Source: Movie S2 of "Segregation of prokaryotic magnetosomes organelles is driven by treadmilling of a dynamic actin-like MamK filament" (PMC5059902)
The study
The authors use live fluorescence imaging, photokinetics and electron microscopy in the magnetotactic bacterium Magnetospirillum gryphiswaldense MSR-1 to study how magnetosomes (membrane-enclosed magnetite crystals arranged in a chain) are positioned and passed on during the cell cycle, and what the actin-like protein MamK does in this.

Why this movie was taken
It shows the mutant strain mamK D161A, in which a conserved aspartate in the ATPase domain of MamK is replaced by alanine; a separate movie shows wild type. Synchronized living cells lie on an agarose pad. Green is MamC-EGFP, a fusion to an abundant magnetosome protein, used as a marker of magnetosome chain position. The cell bodies appear red/dark; the paper does not say what the red is (possibly the transmitted-light image). Single panel, no printed clock. One frame every 10 min, stated total 240 min (the file has 26 frames), played at 4 frames per second. Scale bar 1 µm.

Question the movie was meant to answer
Where is the magnetosome signal in the mutant cells over time, does its position or distribution change, and how is it shared between cells as they grow and divide?

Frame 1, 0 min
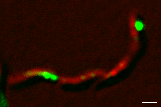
Magnetospirillum gryphiswaldense is a helical bacterium that builds membrane-bound magnetite crystals and strings them into a chain that works as a compass needle. MamJ tethers the magnetosomes to filaments of the actin-like protein MamK. In wild type, other work places the chain at midcell, where division splits it, and each daughter then brings its half back to its own midcell by MamK treadmilling (PMC10653835). The D161A mutation hits the ATPase domain; in the related AMB-1, MamK D161A still forms filaments but cannot hold magnetosomes in place normally (PMC5550748). This movie asks whether chains can be positioned and shared without that activity.

At the start, MamC-EGFP marks two main magnetosome groups along a curved string of cell bodies. One is a double-lobed row about 1 µm long with a weaker tail, together just over 2 µm, reaching up to a break in the cell outline that is probably a division site. The other is a compact cluster 0.7–0.8 µm from the string's far tip, probably an old pole. Faint foci between them may be a few magnetosomes or unincorporated MamC. Farther along, two cell tips already lie side by side, so a cell boundary sits there. A polar cluster would fit failed centring, but one frame cannot show whether it is stuck or passing through.

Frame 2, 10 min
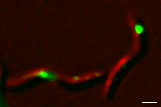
The cell carrying the compact cluster swings its free end about 1 µm away from its neighbour's tip. The two tips already overlapped at the start, so division between them was probably complete, or nearly so, before filming. Bending strain or simple sliding could have parted them, and whether a last envelope link broke cannot be seen.

Separation did not split a magnetosome chain. The swinging cell keeps its MamC-EGFP cluster near the pole away from its neighbour, with only faint foci elsewhere, and the cluster has not clearly moved toward midcell. That is compatible with impaired MamK-driven positioning, but ten minutes is too short to call it stuck. In the neighbouring string, the body with the double-lobed row tips at its junction with the next body, so the facing ends step out of line. The row ends at that junction and does not cross it. The lobe beside the junction dims and blurs, and the compact cluster in the other cell dims by about a fifth as well, so a focus change or tilt is likelier than loss of magnetosomes.

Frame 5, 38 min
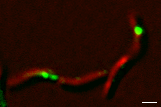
The mutant holds its large magnetosome groups almost still, and its cells do not measurably lengthen. In the freed cell, the MamC-EGFP cluster stays about 1 µm from the pole for nearly half an hour, with a net shift of no more than 0.2 µm. That makes a quick pass toward the centre less likely and fits MamK filaments that cannot drive repositioning, though anchoring or crowding near the pole could look the same.

In the neighbouring string, the dim lobe sharpens and brightens again beside its unchanged partner. This supports the earlier idea that it had tilted out of focus, so no chain growth is needed to explain it. The faint foci in the body beyond the row's junction change position and shape between frames, probably small, loosely held magnetosome groups or free MamC patches. That body's tip comes about 0.2 µm closer to the freed cell, but its other end moves with it, so the whole body slides back after the tilt rather than elongating. Neither main group is divided.

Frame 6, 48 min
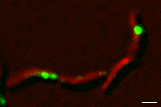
The freed cell is now bending sharply near its middle, probably because a division site is weakening there. Its lower half swings as a nearly straight unit while the half carrying the compact cluster stays almost in place, and the outline narrows and breaks at the hinge. A helical turn rolling out of focus could look similar, so separation is not yet certain.

If this is a division site, magnetosome sharing will be very lopsided. The bright MamC-EGFP cluster lies wholly on one side, still about 1 µm from the old pole, and the other half has only faint foci, which travel with the moving body. In wild type, a midcell chain would be cut by the septum; here the septum would miss it. The cluster's stillness as its cell flexes fits failed positioning, though local anchoring remains possible.

The neighbour's double-lobed row and weak foci barely change.

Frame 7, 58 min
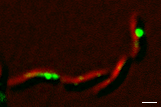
The freed cell's outline now breaks at its hinge: the two halves end in separate, offset tips, and the lower one rotates and curves independently. This supports a division site over a helical turn out of focus, but the tips still touch, so whether division is complete cannot be told. If it is a septum, sharing is strongly unequal: one half has the whole bright MamC-EGFP cluster, while the other has only faint foci, too weak to be a comparable chain.

In these ten minutes the cluster moves mainly with its cell, about 1 µm from the old pole, although it is some 0.3 µm farther from that pole than at the start. The half that carries it is only about 3 µm long, so the cluster lies a third or more of the way along it, mainly because the hinge defines a shorter cell around it rather than through active centring. A weak focus now shows between the cluster and the hinge.

The neighbour's outline remains interrupted beside its double-lobed row, as it has been from the start. If that is another division site, the row lies entirely on one side, close to a future new pole. Its own shift is too small to call transport.

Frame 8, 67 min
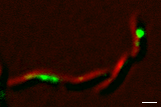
The large magnetosome groups stay on the same sides of the probable division sites, so the unequal distribution persists. In the half with the compact cluster, MamC-EGFP barely shifts relative to the old pole, while the small second focus below it becomes more distinct. The other half still has only faint signal. Their facing tips remain offset but very close, so the two may still be joined by an incomplete septum or a thin envelope link.

In the neighbouring string, the double-lobed row looks more diffuse and its bright lobes sit farther apart, by about 0.3 µm, mostly because the lobe away from the junction has shifted inward. The magnetosomes may have loosened along the cell, but a small roll or focus change is at least as likely, as with the earlier dimming. The row has not crossed the suspected division site. That site is still unproven: the cell body remains interrupted there, yet its upper edge looks more continuous than before.

The weak foci again change more than the main groups, as expected of small, loosely held particles, though individual ones cannot be tracked at this interval.

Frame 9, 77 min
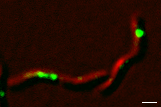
The two halves of the freed cell look like one continuous S-shaped cell again, with the outline running smoothly through the hinge. Either they are still joined at an incomplete septum, they are separate cells pressed end to end, or a helical turn had dipped out of focus there. Unequal sharing is therefore a prospect, not yet an outcome: the compact MamC-EGFP cluster still sits about 1 µm from the old pole, and only faint foci lie beyond the hinge. The small focus beside the cluster dims sharply, which one frame cannot separate into focus change, movement or loss.

In the neighbouring string, the double-lobed row sharpens into two distinct foci now about 0.9 µm apart, compared with 0.4 µm at 58 min. Because the lobes are sharp, blur alone does not explain the wider spacing. The inner lobe has shifted away from the junction while the outer one has kept its place, so magnetosomes may have spread along the cell, or a roll may expose a different part of the row. The row still does not span the suspected division site.

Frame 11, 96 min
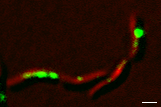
The freed cell comes apart again at its hinge. The halves are joined at 77 and 86 min; by 96 min the outline breaks there and the lower half swings its far end away. The break looks much like the one at 58–67 min, which closed again, so it fits a nearly finished septum flexing under bending strain, or separate cells touching, without proving separation.

The compact MamC-EGFP cluster barely shifts through this, so the hinge misses it. Sharing is unequal but not all-or-none. Weak foci have returned between the cluster and the hinge, and the lower half carries weak patches, one now near its upper end. That patch changes sides as the half reorients, so a roll about the long axis explains it better than transport.

In the neighbour, the row's weak tail, present from the start, brightens and holds a growing share of the signal within the same 2.3 µm or so. Between 86 and 96 min the other groups brighten by a quarter or more as well, so focus or overall signal accounts for much of this, though some magnetosomes may have spread inward. The row still stops short of the suspected division site.

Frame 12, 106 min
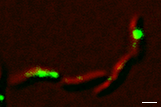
The body carrying the double-lobed row tilts at its junction, so its end and the facing end of the next body are now offset. Their dark edges still touch, so this is a step at a probable division site and not proof of separation. If a septum lies here, the MamC-EGFP row ends at one cell's new pole while the other carries only weak foci, because the septum passes beside the row and not through it. That would be a second lopsided inheritance. The row's tail dims again, which supports a focus or signal change as part of its brightening at 96 min.

The hinge between the other two bodies closes again, with faint cell body bridging it, so the gap at 96 min was not final separation. They may still share a thin envelope link, or may be separate cells that touch. The lower body swings back and shows a step in its outline, probably a helical turn, though an early constriction is possible. Its weak patches rearrange as it reorients. The compact cluster sits just over 1 µm from the old pole, with no directed movement in this interval.

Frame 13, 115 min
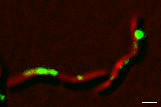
The two halves of the neighbouring string swing back into line. Cell body now faintly bridges their junction, but a notch remains beside the double-lobed row. That fits a nearly finished septum, or separate daughters pressed end to end. Either way, the MamC-EGFP row still ends just short of it. The row shifts sideways by only 0.1–0.2 µm as its cell bends, so that sideways step is probably carried rather than transported. Its weaker tail, away from the junction, looks more continuous, within the focus changes seen before. The other half keeps one small focus in place and loses a fainter one from view.

The other pair again forms a smooth S through its hinge, and the step in the lower body softens, favouring a helical turn over a new constriction. A weak patch there now lies at the opposite edge, probably from rolling. The compact cluster has not moved in this interval, but over nearly two hours its distance from the old pole has grown by about 0.35 µm while its half has stayed close to 3 µm long. That is at most a very slow drift toward the middle, and a tilt of the pole could contribute.

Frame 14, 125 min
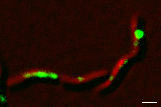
The mutant keeps its magnetosomes where they were along each cell, with only a small change across the cell width. The double-lobed MamC-EGFP row moves sideways by about 0.2 µm, and a strip of cell body now shows on its outer side. Because the body shifts less than the row, a slight roll of the helical cell probably contributes, rather than bending alone as I suggested last time. The row's end stays level with the suspected division site, so there is no sign of transport toward that cell's middle.

The junction beside the row interrupts the cell outline more clearly again. Its repeated opening and closing at the same place strengthens the case for a septum, although a thin link could persist. Beyond it, the sister keeps its one small focus in place, somewhat dimmer.

The other pair barely changes: the compact cluster stays put, and the weak patches keep roughly the same positions. With little bending here, they rearrange less than before, which supports rolling as a cause of their earlier shifts.

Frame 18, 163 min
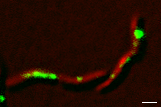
The hinge in the freed pair opens once more, at 144 min, and closes by 154 min, again without redistributing magnetosomes across it. The lower body swings out and returns to the same contact point, which supports a nearly finished septum with a thin link, though touching daughters could still look like this. The compact MamC-EGFP cluster stays put on its side throughout.

The weak patches in the lower body are more firmly held than I suggested: they keep their order, with the outermost about 1.4–1.5 µm apart, while the cell swings. They are probably small magnetosome groups attached to something inside the cell, not free-drifting particles. They neither merge nor gather into one midcell chain.

In the neighbour, the double-lobed row merges into a more continuous streak, and its brightest part lies about 0.2 µm farther from the junction. Its cell keeps its place, so the signal has shifted within the cell. Magnetosomes spreading slowly toward the middle would explain this, but so would a slight roll or a brighter tail. The sister keeps its single focus in place.

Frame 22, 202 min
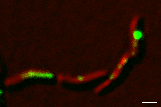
The cell carrying the double-lobed row may now be completing its division, with the septum passing beside the magnetosomes rather than through them. The junction changes shape from about 173–182 min, and by 202 min the facing ends look blunt and the cell outline is fully interrupted between them. This junction has been interrupted before, so a thin link cannot be excluded. The body with the row keeps about nine tenths of the pair's MamC-EGFP signal, now a continuous streak about 2 µm long that ends roughly 0.3 µm from the facing end. The sister has only its one small focus.

The row's centre lies about 0.2 µm farther from the junction than at 163 min. Its cell has hardly moved and the facing end has drawn back only about 0.1 µm, so the magnetosomes have shifted slightly within the cell, toward its middle. Passive spreading or weak filament pull could do this; a roll could mimic it.

In the other pair, the hinge sharpens into a step without a wide gap. The compact cluster stays put, and the weak patches below keep their order and roughly 1.4–1.5 µm spacing, supporting attachment inside the cell. The row dims by almost a third and the cluster slightly, probably from focus or bleaching.

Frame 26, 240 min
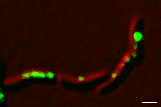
The mutant ends the movie with its magnetosomes still off-centre and very unevenly shared. The break beside the MamC-EGFP row has persisted since 202 min with blunt facing ends, which favours division there, although the outline was also interrupted for the first half hour. The row resolves into several groups within about 2 µm and still ends 0.2–0.3 µm from the probable new pole. Its centre has not moved since 202 min and lies about 0.4 µm from its cell's middle. At the start that distance was about 0.9 µm, so the signal has crept inward over four hours without becoming centred. Foci elsewhere sharpen and brighten too, so the continuous streak at 202 min was probably partly blur, and the dimming then was focus rather than bleaching.

The sister's single focus lies near midcell, but it was there well before, so it was not delivered by recentring after the break.

The compact cluster has also crept, to about 0.4 µm farther from the old pole than at 0 min, and weak patches flank the still-stepped hinge. MamK D161A probably leaves magnetosomes held or only slowly displaced, not actively recentred, though this movie alone cannot distinguish static filaments from other anchoring.

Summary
In *M. gryphiswaldense*, MamJ links magnetosomes to MamK filaments; in wild type, filament treadmilling centres the chain so that division splits it and each daughter recentres its share (PMC10653835). In this D161A mutant, MamC-EGFP marks two large, off-centre groups that persist throughout. Two cell tips that overlap at 0 min part by 10 min without splitting a group. From 48 min, the freed cell flexes at a hinge that opens (58–67, 96, 144 min) and recloses (77–86, 106–134, 154 min), so its division remains unproven. The junction beside the double-lobed row is interrupted from 0 min, is partly bridged at times, and stays broken with blunt ends from 202 to 240 min, probably completed division with the row wholly on one side. Both groups creep rather than stay fixed. The cluster's distance from the old pole grows from about 0.7 to 1.1 µm, mostly in the first hour. The row's centre moves about 0.5 µm inward, from roughly 0.9 to 0.4 µm off midcell, as its tail gains signal. Neither group is visibly split.

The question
The movie answers partly. The signal is off-centre at 0 min and, less so, at 240 min: the row ends beside a probable new pole, and the compact cluster stays on one side of its hinge. Sharing looks very uneven: the cell beyond the row's junction has one small focus, and the body beyond the hinge only weak patches. In the paper's wild-type movie, the halves of one split chain move apart from about 1.3 to 3 µm in 95 min, roughly 0.9 µm each; the mutant's groups move 0.4–0.5 µm in 240 min, several times more slowly. The limits are uncertain separation, few cells and little growth. The result fits impaired MamK-driven positioning, but does not show filament dynamics or exclude other anchoring, for instance through MamY, a second scaffold for magnetosomes (PMC10653835).

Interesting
1. Both large groups creep toward the middle of their own body (0 versus 240 min) although the bodies hardly move. Residual MamK activity, passive spreading or slow rolling could explain this; in AMB-1, D161A cells contain both static and mobile magnetosomes (PMC5550748). Confidence that the signal shifts is moderate, in its cause low; tracking many cells in z-stacks, beside a *mamK* deletion, would test it.

2. Weak patches below the hinge keep their order and 1.4–1.5 µm spacing while the body swings (125–202 min), yet their signal roughly triples between 0 and 202 min with similar cluster brightness. New magnetosomes or MamC recruitment onto held sites could explain this, but so could focus. Confidence in attachment is moderate, in new material low; calibrated z-stacks with correlative electron microscopy would help.

3. The same junctions repeatedly open and close, while body lengths change by only a few per cent in 240 min. Tomograms of connected cells of this mutant, in the paper's other movies, show MamK filaments crossing the division site, so a filament or late envelope link may hold the halves; touching daughters could look similar. Confidence is moderate that these are division sites. A membrane dye, labelled FtsZ and cytoplasmic photobleaching would show whether the halves are still connected.

